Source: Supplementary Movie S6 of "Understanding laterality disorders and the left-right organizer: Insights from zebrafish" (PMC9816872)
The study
A review of human left-right laterality disorders and of what zebrafish embryos have taught about the left-right organizer, a transient embryonic structure that in zebrafish is called Kupffer's vesicle (KV). KV arises from a small group of precursors, the dorsal forerunner cells.

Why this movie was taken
It illustrates one period of KV development, from the tailbud stage (about 10 h after fertilization) to the 4-somite stage. A live, transgenic Tg(sox17:GFP-CAAX) embryo was filmed inside its chorion; no treatment is mentioned. The membrane-localized GFP outlines KV cells. It is shown with an inverted lookup table, so darker green means more signal and the background is pale. Single panel; the printed clock is hours:minutes and runs from 00:00 to 01:30 over 46 frames (about 2 min apart if evenly spaced). Scale bar 25 µm. Embryo orientation is not marked on the frames.

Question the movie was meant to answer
How do the shape and arrangement of the labelled cells, and of the group as a whole, change over this period?

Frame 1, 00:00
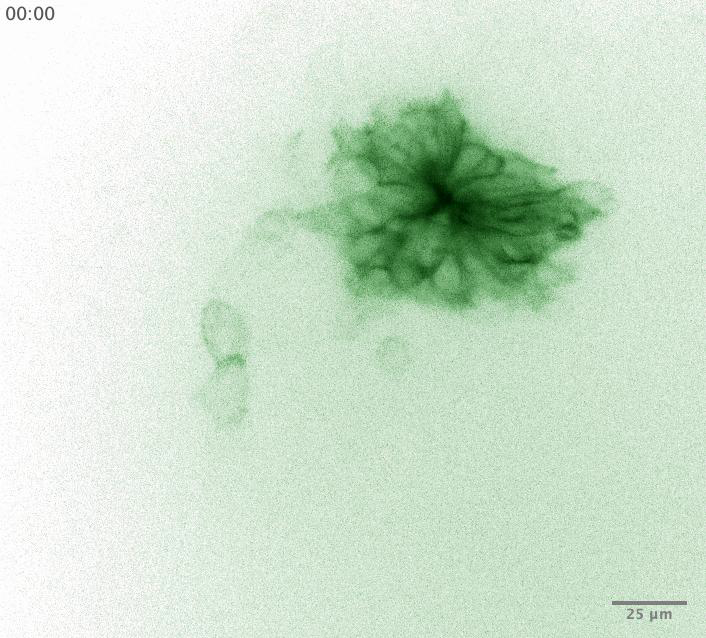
Kupffer's vesicle is built by dorsal forerunner cells, a small group of precursors that travel ahead of the dorsal margin during gastrulation and then turn into a closed epithelium. In other work, these cells gain apical-basal polarity, gather their apical faces at shared points to form rosettes, and open a fluid-filled lumen there, helped by CFTR-driven chloride and water secretion. Cilia grow into the lumen and later drive the flow that biases left-right patterning. This movie covers the assembly stage and asks how loosely ordered precursors become a vesicle wall; the membrane GFP reports cell outlines, not flow or cilia.

The precursors have already clustered and begun to polarize. Many are elongated or wedge-shaped, with narrow ends converging on one off-centre focus and broader ends facing outward, as in a rosette. GFP is strongest at that focus, probably because many apical membranes are packed together, perhaps with added apical membrane delivery. No clear lumen is visible. Order is incomplete: cells on the side farther from the focus look rounder and less aligned, and the cluster, about 90 µm across, has a ragged edge with a tapered extension. The faint, separate cells, including a touching pair, are probably sox17-expressing endoderm.

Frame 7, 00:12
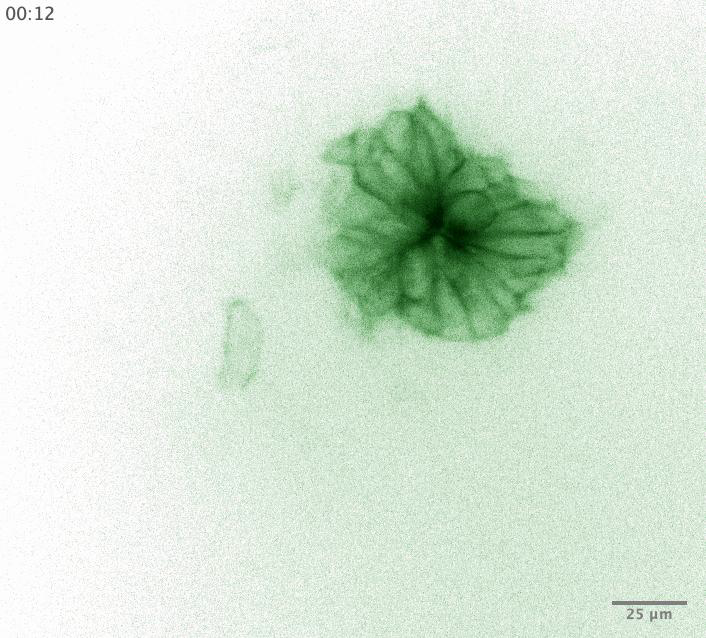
The precursors are extending their rosette order around most of the cluster. Cells on the side that was rounder and less aligned now appear as long wedges, their narrow ends reaching the shared focus and their broad ends forming a smoother outer margin. Much of this appears within the first few minutes, so a shift in focal plane may contribute, but the radial pattern then persists and sharpens. One oval cell near the focus narrows from about 12 to 7 µm, as if still being fitted in. On the other side of the focus a wedge-shaped cell rounds to about 13 µm by 00:12; mitotic rounding is possible, but nuclei are not labelled.

The cluster has also become rounder. Its longest span falls from about 97 to 89 µm as the tapered extension disappears from view, while its shortest rises only slightly, from about 72 to 75 µm. Pulling by apical actomyosin and tightening cell-cell adhesion probably drive this, though neither is labelled. GFP stays concentrated at the centre, consistent with apical faces gathering there, but by 00:10–00:12 the focus is lengthening into two barely separate peaks about 9 µm apart. A tiny pale spot beside them is too ambiguous to call a lumen. One of the paired, probably endodermal, cells has faded from view, perhaps by leaving the focal plane.

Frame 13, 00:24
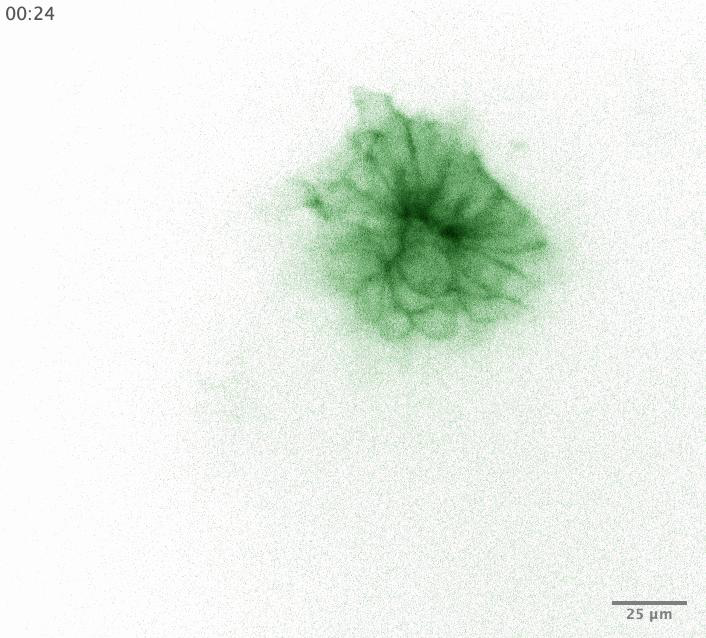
The precursors keep their rosette, but their apical meeting point is no longer one spot. The two GFP-rich peaks, about 9 µm apart at 00:12–00:14, become clearly distinct from 00:18 and lie about 13 µm apart by 00:24, with wedge-shaped cells converging on each. Apical membranes may be spreading apart along a line, or two neighbouring rosettes may be becoming visible. In other work, several small rosettes can become one (PMC10212091), so this need not be a permanent split. A focal shift probably contributes, because outlines soften, the separate endodermal cell fades, and small rounded profiles, perhaps basal cell ends, appear along one margin.

Next to the foci, a rounded profile about 20 µm wide emerges by 00:22. Its GFP haze resembles that of neighbouring cells, so it is more likely a rounded or overlying cell than an open lumen. The cell that had rounded beside the focus stays round until 00:16, then flattens and is lost by 00:22; mitosis is possible, but no division is resolved. Along one side the outer margin straightens while the opposite side stays ragged, and overall size barely changes.

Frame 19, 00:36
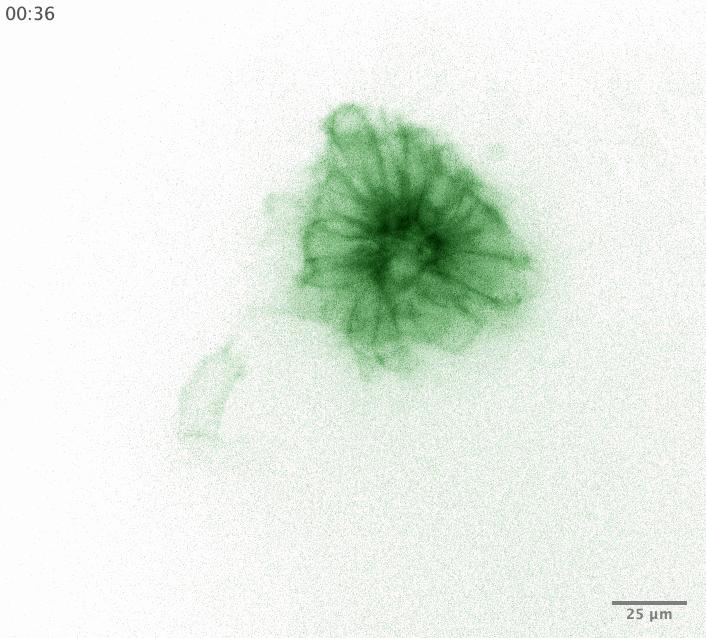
The precursors are opening their apical meeting point into a ring. The two foci do not draw together: they stay about 13–16 µm apart through this interval. Instead, GFP-rich membrane extends between and beyond them until, by 00:34–00:36, they are the strongest parts of a patchy ring around a small pale centre, with narrow cell ends pointing to it from nearly every side. One apical domain spreading open, or two small rosettes joining along their shared side, would both give this pattern. On the margin that showed rounded profiles, long wedges now reach inward, so cells there have probably aligned, though a focal shift could also expose them.

The large rounded profile gives way by 00:32 to a pale one roughly 10 µm wide. It may be a cell narrowing as it is fitted in, or a different optical level. The last pale patch, and a smaller one inside the neighbouring focus, could be early lumen pockets, but the ring's interior still carries more GFP haze than the surrounding cell bodies, so this is unproven.

One edge cell repeatedly extends thin processes and rounds up, so the margin is still motile. The probable endodermal cell returns to focus, elongated. Overall cluster size barely changes, so this is mainly internal rearrangement.

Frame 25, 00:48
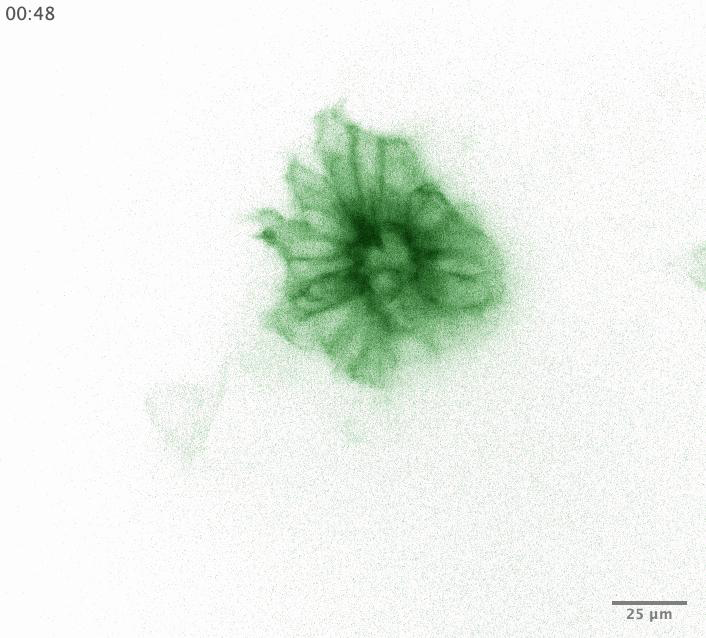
The precursors are spreading their shared apical meeting point into a broader domain. The GFP-rich ring persists, and its two strongest parts are still about 15 µm apart on facing sides. The pale patch seen at 00:36 stays roughly 10 µm wide, and at 00:42 a second one opens beside it inside the ring and grows to a similar or larger size, so by 00:48 the paler middle is about 13 by 20 µm and divided by a GFP-positive strand. Wedge-shaped cells still point at it from most sides. These compartments could be small lumen pockets about to join, but their haze is at least as strong as that of neighbouring cell bodies, so cells or apical faces seen end-on fit equally well.

At their basal ends, cells on one side separate from about 00:42: clefts open between them and thin processes reach outward, one with a persistently GFP-rich tip. Adhesion is therefore probably tightest near the apices, while basal ends stay free and exploratory; a focal shift may exaggerate the sudden onset. The opposite margin becomes smoother and rounder. Overall size hardly changes.

The probable endodermal cell turns from elongated to triangular, and a faint process extends toward the cluster, consistent with active crawling; contact is unresolved.

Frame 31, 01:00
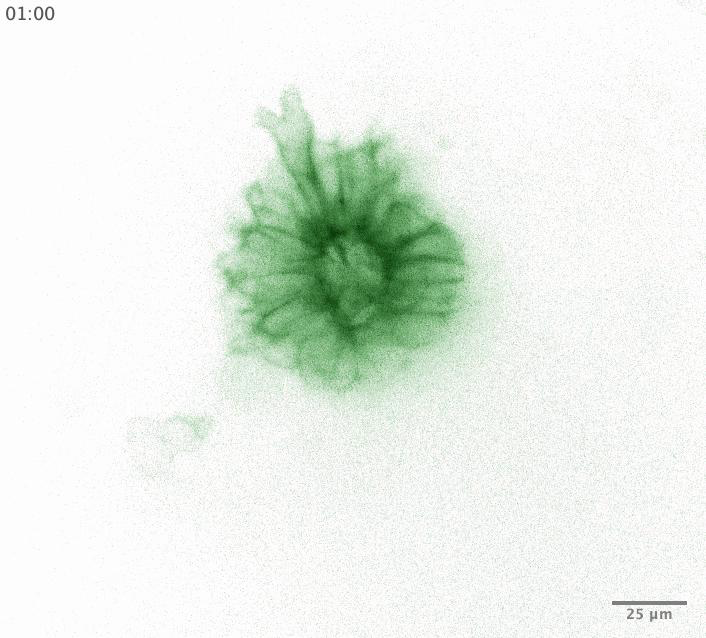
The precursors are widening their shared apical domain and moving toward a single rosette with a common centre. The space inside the GFP-rich ring broadens from about 15 to 22 µm across its short axis, and GFP is spread more evenly around it instead of piling up at one focus. The rounded compartments seen at 00:48 blur into one larger area by about 00:54, as expected if small pockets or apical patches are joining. Fine strands and slit-like pale gaps appear inside by 00:58, but the interior is still hazy, so an open lumen remains unproven.

On the side that had looked smooth, long, straight cell borders now radiate from the ring, making the body rounder at similar size. One cell keeps its narrow end at the ring while its basal end sends out a thin tip, broadens and then forks, reaching about 15–20 µm past its neighbours. Apical anchoring evidently tolerates basal motility.

The probable endodermal cell loses its triangular shape and forms a GFP-rich protrusion facing the cluster. The cluster itself shifts about 12 µm, through tissue movement or embryo drift.

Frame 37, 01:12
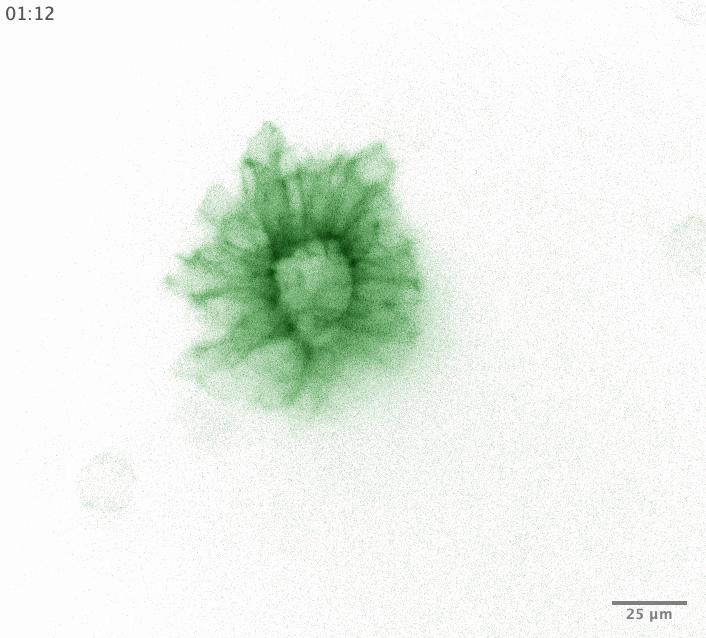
The precursors now form a nearly continuous ring around one apical space whose interior is clearing, which strengthens the case for a young lumen. Until 01:00 that interior carried slightly more GFP signal than the surrounding cell bodies; it drops below them from about 01:04 and is about 20% weaker by 01:12. The space widens from about 21 to 25 µm across its short axis. Its edge sharpens mostly by 01:06, and the strands and slits inside become less distinct, as if small pockets are joining; a narrow extension on one side may be one still fusing. Its scalloped, GFP-rich rim, where narrow cell ends meet, fits apical facets and junctions lining a cavity. Fluid secretion probably helps, but haze persists inside, so apical membranes seen face-on remain possible. In other work, cilia extend into the lumen once its area reaches about 300 µm² (PMC10212091), a size this space passes at about 01:04–01:06; cilia are not labelled here.

Basal ends stay motile. The forked process frays, rounds by 01:10 and shortens to a single taper, while a neighbour's thin process broadens into a blunt end. Clefts deepen elsewhere along the margin.

The probable endodermal cell loses its protrusion, fades, and by 01:12 appears as a faint disc about 20 µm wide. It has probably rounded up, though another cell could have entered focus.

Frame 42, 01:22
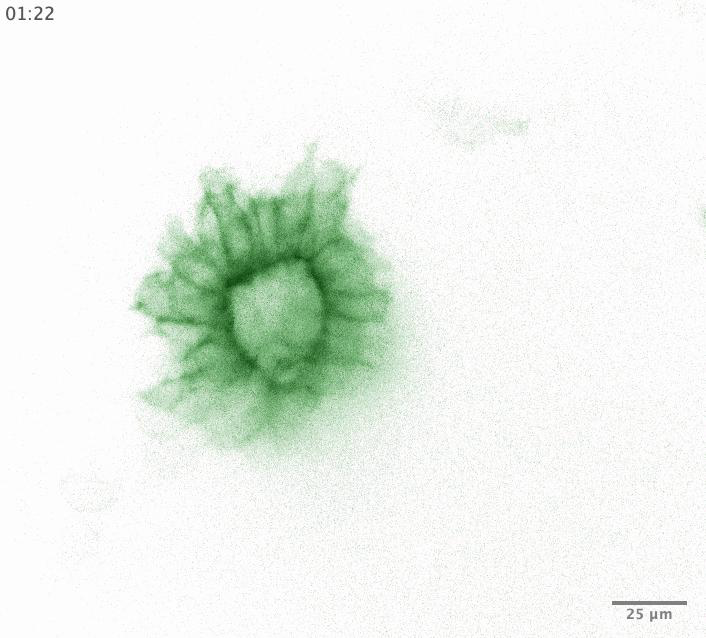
The precursors are enlarging their shared apical space, as expected if a young lumen is inflating. The space widens steadily from about 25 to 30 µm across its short axis, and the whole cluster grows in outline by about 5%, so the widening space partly pushes the wall outward. Around most of the circumference cells also become slightly shorter from apex to base, on average from about 25 to 23 µm. The interior keeps clearing relative to the cell bodies. The narrow extension opens toward the main space and a rounded end forms around a few remaining small compartments, which fits late fusion of a neighbouring pocket. The rim also loses much of its scalloping, which fits apical faces stretched by fluid pressure or tightened by junctional actomyosin; neither is labelled, and remaining haze inside still leaves open a view onto apical membranes.

Basal ends remain independent: two groups splay apart across a deepening cleft, and one sends out a thin tip by 01:22.

The rounded, probable endodermal cell seems to divide. It stays round until 01:16, lengthens to about 25 by 16 µm at 01:18, and at 01:20 two cells lie in its place, meeting at a GFP-rich border, as expected of new daughters; nuclei are unlabelled, so a second cell coming into focus is not excluded. Another separate cell, also probably endodermal, appears at 01:16 and elongates.

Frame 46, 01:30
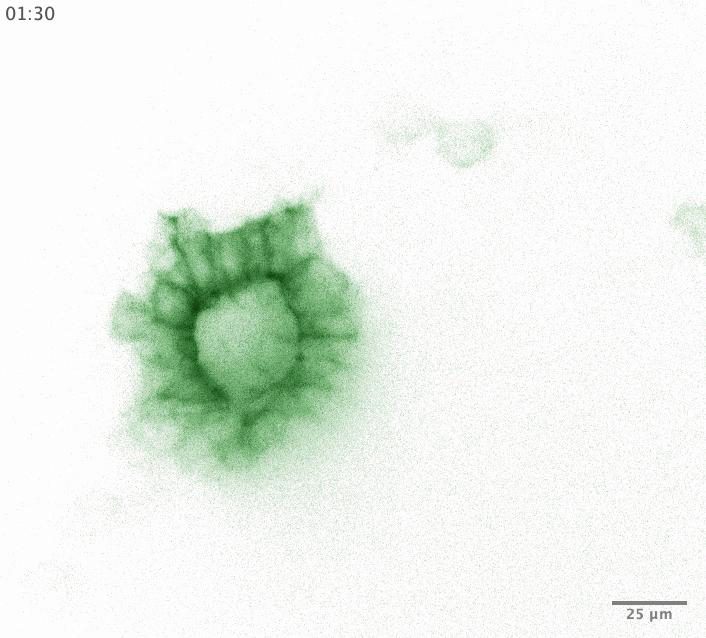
The precursors now look like the wall of a young vesicle, and their shared apical space is still enlarging. It widens from about 30 to 35 µm across its short axis and its cross-section grows by about 20% in eight minutes. It also becomes somewhat rounder, as the small compartments at one end are reduced to strands by 01:30. Late fusion under fluid pressure would do this, although those compartments may also have left focus; a GFP-rich seam still runs outward from that end, where neighbouring cells meet. The interior is now about 30% weaker in GFP than the cell bodies.

The cluster's outline no longer grows, so the wall thins instead. On both flanks with the clearest outlines, cells shorten between apex and base from about 25 to 20 µm, and the opposite side shortens by about 3 µm. Long basal tips retract, smoothing one margin, and a neighbouring cell rounds up. Stretching by a filling lumen or cortical contraction could explain this; tilt of the vesicle remains possible.

One probable endodermal cell rounds up. Overall, clustered wedges have become a single rosette around a probable lumen, while remaining haze still prevents proof that it is open.

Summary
Dorsal forerunner cells build Kupffer's vesicle by turning from a cluster into an epithelium with apical faces inward and basal ends outward. At 00:00 many are already wedges converging on one GFP-rich focus, and by 00:12 this order extends around most of the cluster. The focus resolves into two about 13 µm apart by 00:24. They do not draw together; by 00:36 they are the strongest parts of a ring with a pale centre, although focal shifts contribute. The ring surrounds two small compartments at 00:48 and one space about 25 µm across by 01:12. Its interior falls below the GFP level of the cell bodies from about 01:04, and it reaches about 35 µm at 01:30, so it is probably a lumen.

The wall thins around most of its circumference while basal ends protrude and retract. In other work, actomyosin and adhesion gather apical faces, and CFTR-driven secretion inflates the lumen. This movie labels none of these, and shows no cilia or flow.

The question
The movie answers the question partly. It clearly shows the precursors changing from an irregular, ragged cluster with an off-centre focus (00:00) to a single rosette around one broad space (01:12 to 01:30). Many cells are wedges throughout; the main change is that their apical ends spread from focal points into a ring, after which the wall shortens from apex to base (about 26 to 21 µm on average from 01:00 to 01:30). The group becomes rounder (length to width about 1.3 to 1.1) and its outline area grows by about 17%. Less certain is the route between: two foci (00:24), then two compartments (00:48), fit either joining rosettes or one apical domain spreading open, and one shifting focal plane cannot trace every cell or prove an open, sealed lumen.

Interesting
Basal ends extend, fork and retract while some of the same cells keep their apices at the ring (00:48 to 01:12). They could be sensing matrix, pulling on neighbours or testing a boundary; earlier, forerunner protrusions touch neighbouring cells and are repelled through Eph/ephrin signalling (PMC4958335). The motility is clear but its role is a guess; mosaic actin labelling and local Rac inhibition would test it.

From 01:00 to 01:30 the central space gains about 680 µm² in cross-section, but the cluster's outline only about 330 µm². The wall's own cross-section therefore falls, so cells may flatten, lose volume or move out of plane. In other work, ion flux changes cell volume as this vesicle is remodelled (PMC5800858). I am moderately sure; 3D cell-volume measurements, with and without CFTR inhibition, would separate these.

The cluster moves about 80 µm across the field in 90 minutes, faster toward the end. A probable endodermal cell beside it, which seems to divide at 01:20, moves similarly and stays about 83–97 µm away, so tailbud movement or embryo drift may carry both, rather than active migration. The displacement is clear, the cause is not; tracking labelled notochord and tailbud nuclei together with the vesicle would show relative motion.

